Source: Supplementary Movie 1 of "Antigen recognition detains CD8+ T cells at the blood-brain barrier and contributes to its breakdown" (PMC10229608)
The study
The authors ask whether mouse blood-brain barrier endothelial cells can present antigen on MHC class I to CD8+ T cells, and how this affects the T cells and the barrier. They use cultured primary mouse brain microvascular endothelial cells (pMBMECs) and live mice.

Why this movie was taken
It follows naive CD8+ T cells and pMBMEC monolayers together over time, with or without the antigen, under static conditions (no flow). The T cells are OT-I cells, whose receptor recognises the ovalbumin peptide SIINFEKL; they express tdTomato (red). The pMBMECs come from VE-cadherin-GFP mice, so green marks endothelial cell junctions; they were stimulated with TNF-α/IFN-γ. Columns: Control (peptide-pulsed pMBMECs without T cells), No Peptide (unpulsed pMBMECs with T cells), SIINFEKL (peptide-pulsed pMBMECs with T cells). Rows: merge, tdTomato, GFP. One image every 30 min on a high-content imager; the printed clock runs from 00:00:00 to 72:30:00 (h:min:s). Scale bar 50 µm.

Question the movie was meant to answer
How do the T cells and the endothelial monolayer behave over three days, and does this depend on the peptide or on the presence of T cells?

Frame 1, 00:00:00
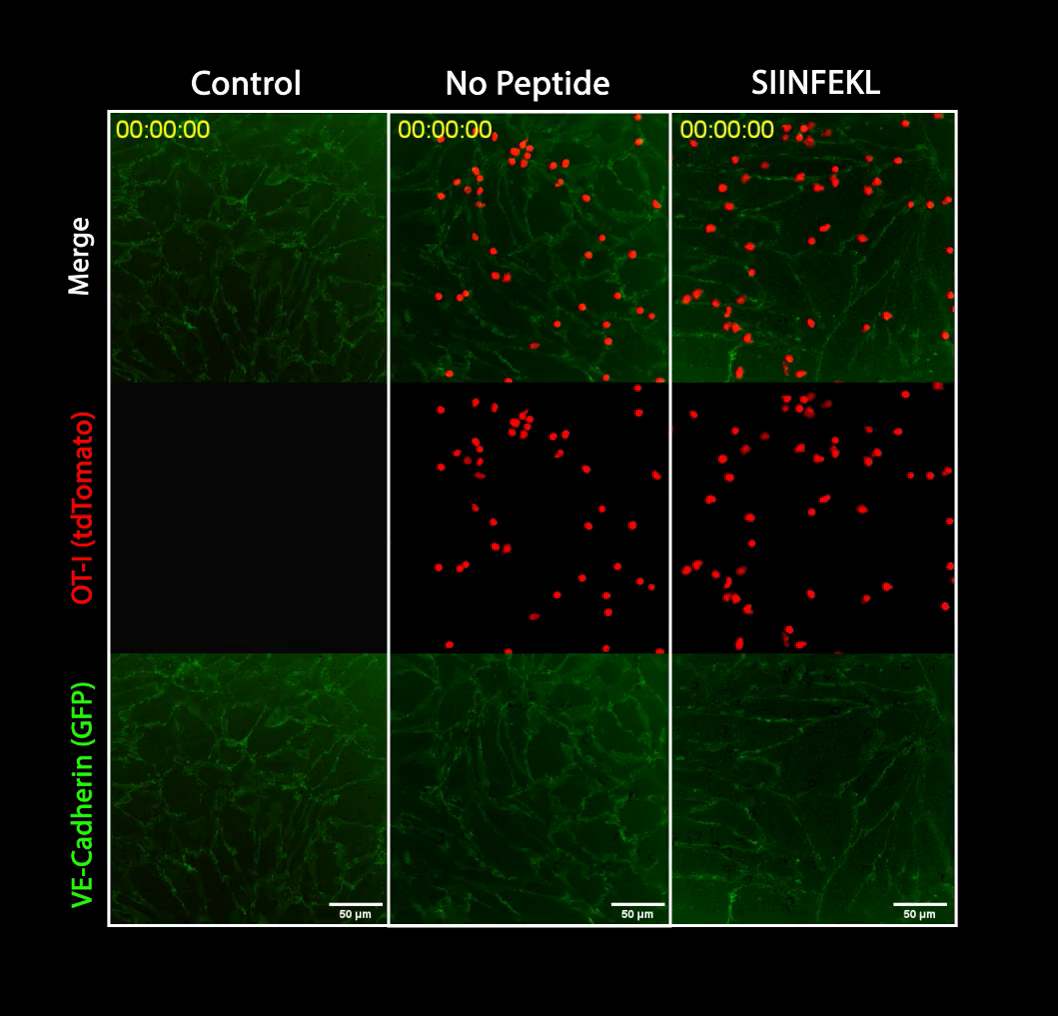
Brain endothelial cells form the blood-brain barrier by sealing to one another, and VE-cadherin holds their adherens junctions together. Inflammatory cytokines such as TNF-α and IFN-γ are known to raise endothelial adhesion molecules and MHC class I. If these cells display SIINFEKL on MHC class I (H-2Kb), the OT-I receptor should recognise it. The experiment asks whether this is enough to arrest and activate naive CD8+ T cells, which normally need costimulation, usually from dendritic cells, and whether activated T cells would then turn on the endothelium that presented the antigen.

At the start, all three monolayers look joined: VE-cadherin-GFP traces thin, somewhat uneven borders around elongated cells, with no obvious large gaps. The borders are fainter and longer in the SIINFEKL field, but the Control was pulsed too and does not share that pattern, so this is probably variation between fields, and each monolayer is best judged against its own start. The T cells are in similar numbers with and without peptide, mostly single, compact and about 7–8 µm across, as expected of resting naive cells. A few with peptide look slightly elongated, too little to show recognition. A single frame cannot tell crawling cells from arrested ones, and none shows the enlargement or clustering of activation.

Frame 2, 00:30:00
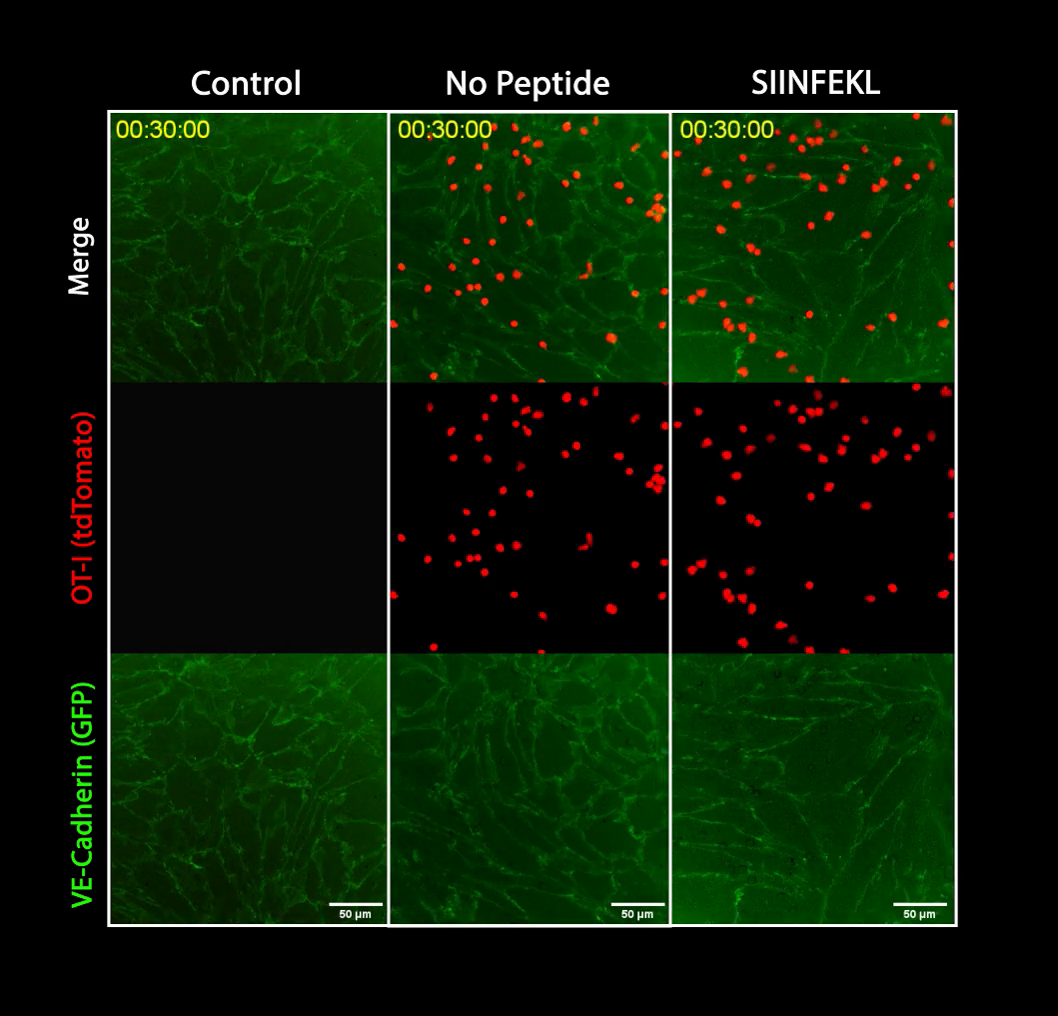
Peptide already appears to hold the T cells in place. With SIINFEKL, most OT-I cells are within about a cell diameter of where they were, and many small groups can be matched between frames. Without peptide, the cells are redistributed: the starting cluster has gone, a new one has formed elsewhere, and few individuals can be followed. The endothelium itself has not rearranged; all three monolayers slide together by about 6–8 µm, a shift of the field that does not explain the difference. Recognition of SIINFEKL on H-2Kb probably gives a stop signal; in other systems, T-cell receptor signalling raises calcium and strengthens LFA-1 binding to ICAM-1 within minutes.

Without peptide, the cells could be crawling on the inflamed endothelium or, if loosely attached, shifted passively by the medium; a 30-min interval cannot separate these. Either reading implies firmer holding with antigen, but not yet activation: the cells remain small, in similar numbers, without large clusters. VE-cadherin borders keep their pattern in all three monolayers, so early arrest brings no visible junctional damage.

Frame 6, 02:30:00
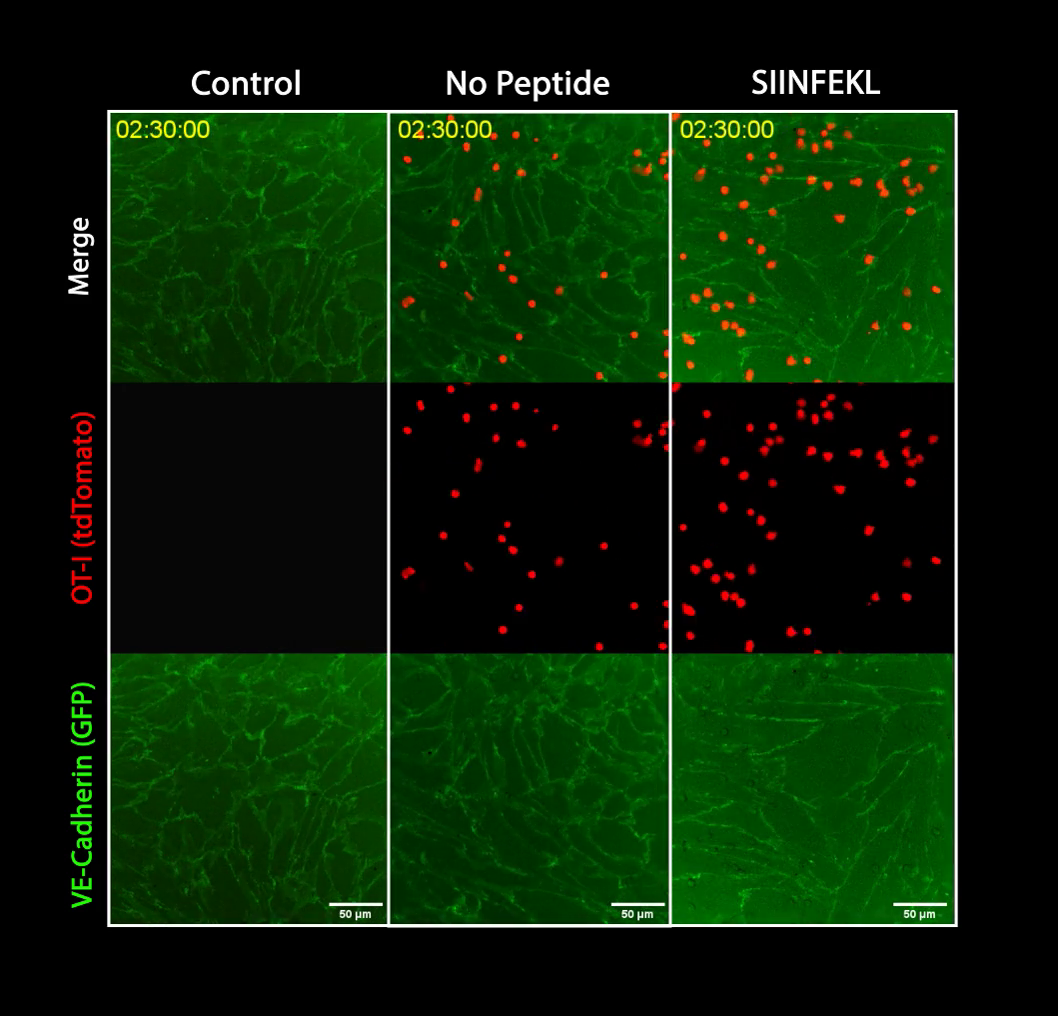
Antigen keeps OT-I cells at the endothelial surface for hours, so the early stop now looks like sustained contact. With SIINFEKL, many individuals and small groups stay recognisable across these two hours, shifting only by about a cell diameter or so, and their number is steady or slightly higher. This fits continued receptor engagement with H-2Kb–SIINFEKL reinforcing integrin adhesion, though neither signal is measured here.

Without peptide, the T cells keep changing places and at least a third fewer remain in the field, from about 55 to under 40. A few are elongated, as crawling cells would be, but cells that detached, drifted or crawled out of view would all lower the count. Inflamed endothelium alone therefore seems to hold naive cells only weakly.

The arrested cells are already slightly broader, about 9 µm across on average against just under 8 µm without peptide. That is too early for blast growth and more likely means that they flatten against the endothelium as adhesion strengthens. They form no big clusters. VE-cadherin borders stay continuous in all three monolayers, including beneath the arrested cells, so two hours of contact has caused no visible junctional breakdown.

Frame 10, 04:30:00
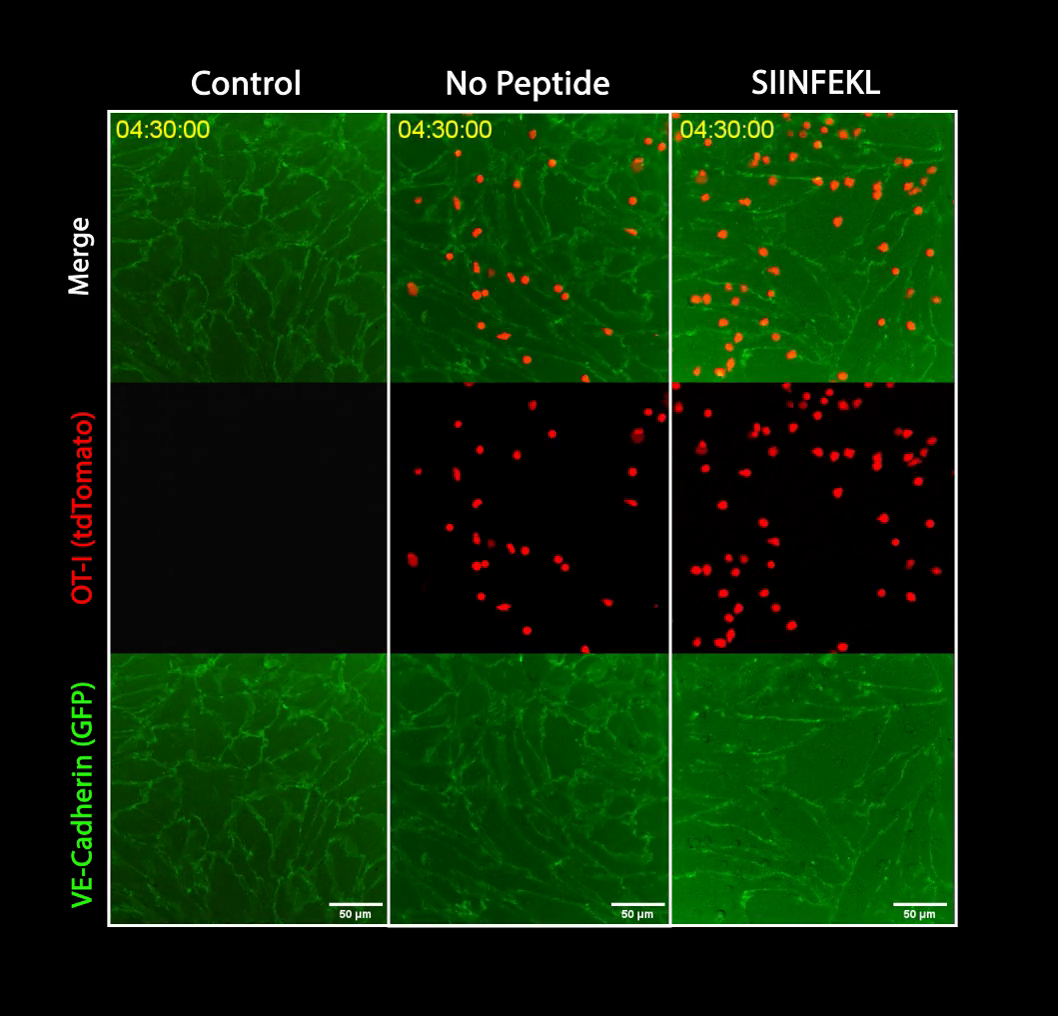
Antigen now seems to confine the OT-I cells rather than freeze them. With SIINFEKL, about 60 remain in the field and several, such as the pair at the edge of the lower group, stay put, but neighbours shuffle by one to a few cell diameters, and a short row that lined up near them loosened again. Recognition of peptide–H-2Kb probably keeps adhesion strong while letting cells make and renew contacts locally. They stay small, without lasting clusters, so blast growth is not yet visible.

Without peptide, most cells change places within each half hour; a loose group gathers and disperses by the next image, and numbers dip only slightly, to about 30. Some are stretched or spindle-shaped, which favours active crawling for these, though passive drift may still move others. A few dim, broad cells barely move even here; they may be out of focus or beneath the endothelium, so staying put does not by itself prove recognition.

VE-cadherin borders keep their pattern in all three monolayers.

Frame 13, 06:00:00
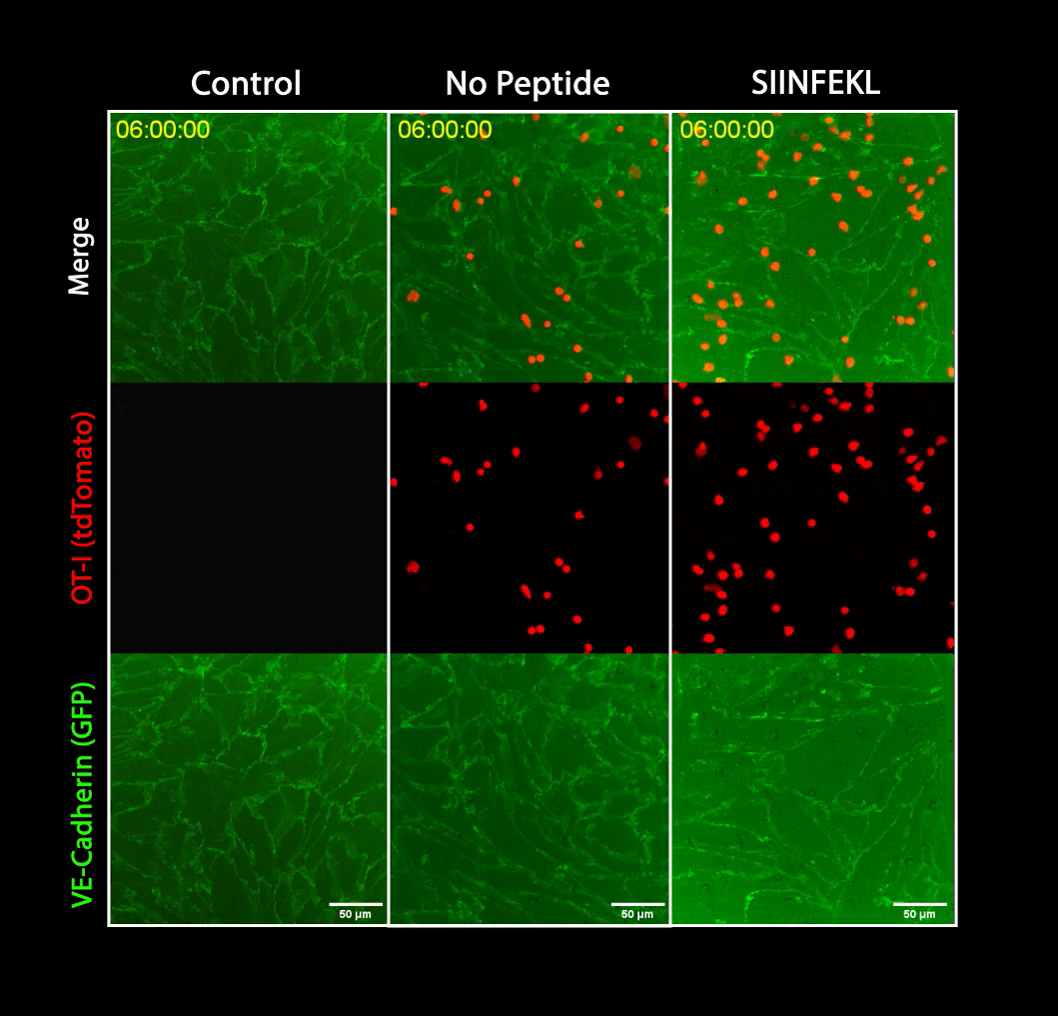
Without antigen, the inflamed endothelium can still hold a minority of naive OT-I cells firmly. One bright, compact pair there keeps its place and spacing for the full 90 minutes, while a larger nearby group gathers and scatters within a single half hour. Cytokine-induced adhesion molecules could hold such cells, so what peptide adds is probably a higher proportion of stable contacts. The count without peptide is level at about 30, so the early loss has slowed, whether through less detachment or a balance with arrivals.

With SIINFEKL, about 60 cells remain and many well-separated ones shift by a cell diameter or less, while the crowded lower group keeps rearranging. A dim, broad T cell newly appears there; it may have moved out of focus, perhaps beneath the endothelium, but crossing cannot be shown. Some peptide-exposed cells look slightly plumper than unexposed ones, too little to call blast growth. VE-cadherin borders hold their pattern in all three monolayers.

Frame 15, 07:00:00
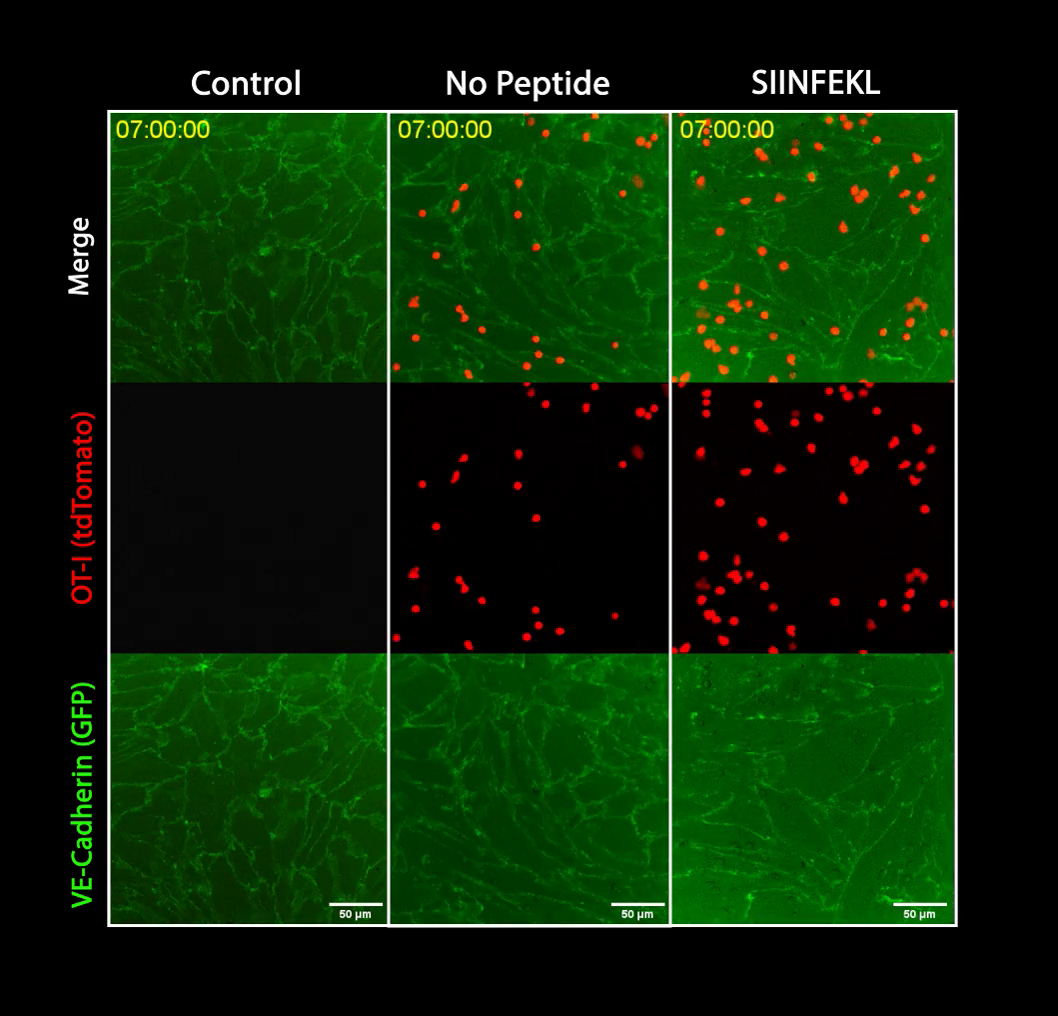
Antigen still confines the OT-I cells without stopping them completely. With SIINFEKL, about 60 remain, and several well-separated cells, including one at the field centre and a pair below it, shift by a cell diameter or less. Elsewhere, neighbours regroup into touching sets of three or four. These could be early T cell-T cell contacts or chance meetings among cells held nearby; similar groups have loosened before, so stable clustering is not established, and there is no clear blast growth. The dim, broad cell in the lower group persists but changes shape and shifts, consistent with a motile cell at another focal depth, though not proof of crossing.

Without peptide, the count stays just under 30, and most cells still change places. The firmly held pair is gone by 06:30, and another close pair holds for half an hour before losing its spacing, so contact without antigen can last for an hour or more and still be temporary.

VE-cadherin borders keep their pattern throughout. A compact GFP-bright patch appears in the Control beside a small ring-shaped border, perhaps a small endothelial cell rounding up; without T cells there, it cannot reflect T-cell attack.

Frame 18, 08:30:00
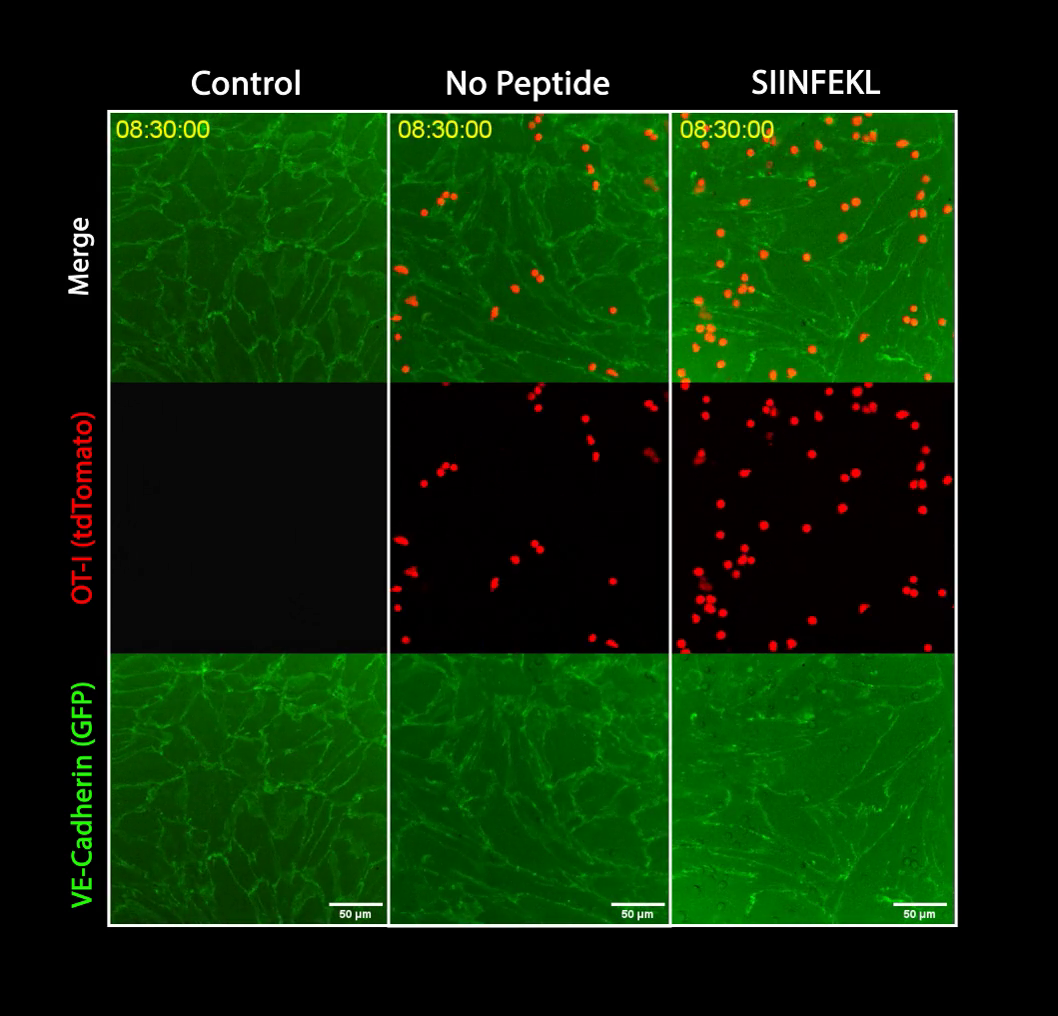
Antigen continues to hold OT-I cells locally, but it has not made them bind lastingly to one another. With SIINFEKL, the touching group in the upper right of the field spreads out within half an hour and does not re-form, so such groups look more like passing contacts than activation clusters. Meanwhile a cell at the field centre and several well-separated neighbours stay within about a cell diameter, and just under 60 remain. This fits adhesion mainly to the peptide-bearing endothelium. Clear enlargement is still absent.

Without peptide, nearly all bright cells change places and the count fluctuates around 25, so the population is roughly holding at a low level. Dim T cells briefly stretch into spindles both with and without peptide, then change shape again. These are probably motile cells at another depth, and their behaviour does not require antigen; whether they lie under the endothelium remains unresolved.

VE-cadherin borders persist in all three monolayers. In the Control, the small ring beside the bright patch is gone by 08:00, and the patch shrinks to a spot on a continuous junction. A small cell may have left the sheet while its neighbours sealed behind it, as in normal turnover.

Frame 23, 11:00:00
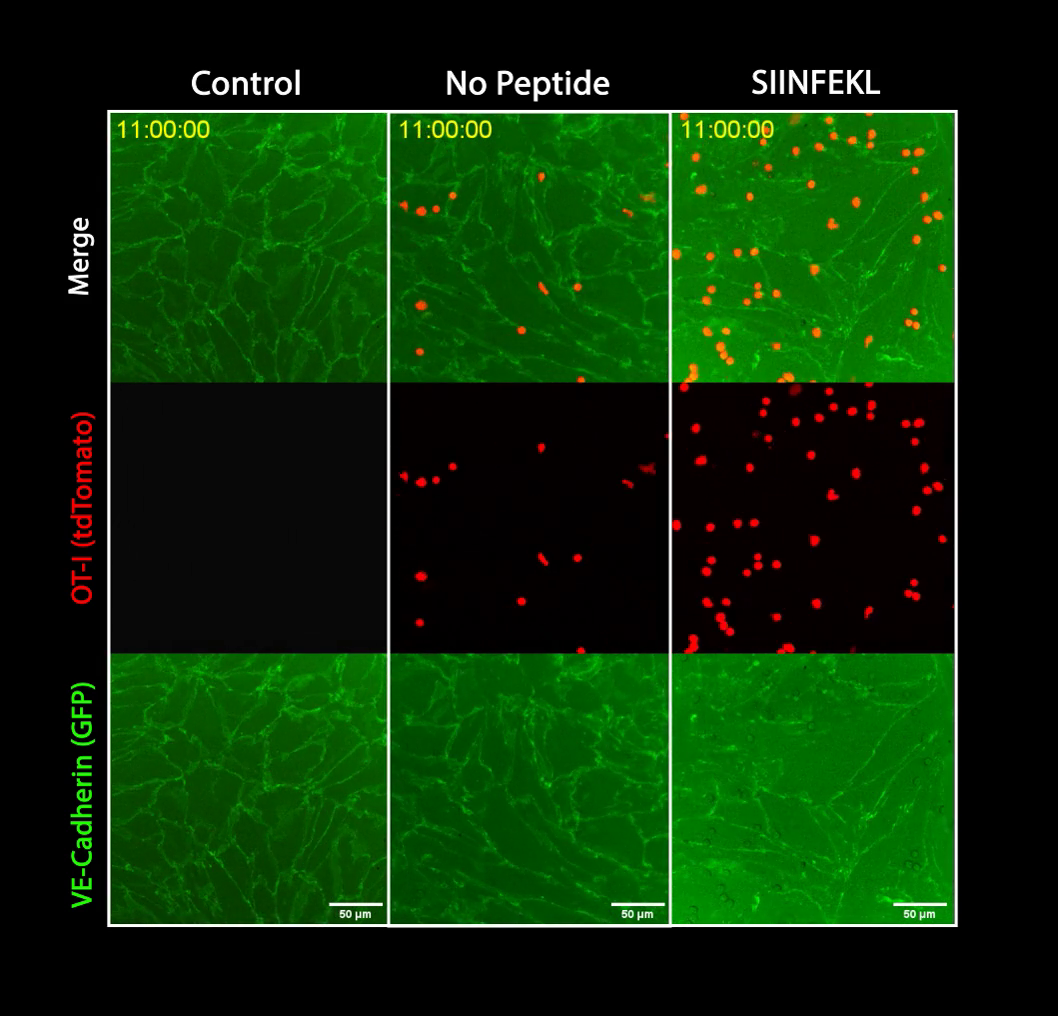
Without antigen, the endothelium is losing its hold on the OT-I cells again: their number falls from the mid-20s to about 15, mostly by 10:00, then levels off. The remaining cells still change places, and several stretch, consistent with crawling. Detachment, migration out of view and death remain possible causes of the decline.

With SIINFEKL, more than 50 cells remain, so the gap between conditions has widened to over threefold. One cell in the upper part of the field barely moves, and a close trio near its lower edge stays together throughout, so some groups do last. Recognition of peptide–H-2Kb is probably sustaining adhesion to the endothelium, with neighbours held side by side; the trio need not be bound to one another. Other cells still rearrange, and there is no convincing population-wide enlargement.

VE-cadherin borders remain traceable in all three monolayers, so 11 hours of antigen-dependent contact has caused no obvious junctional loss.

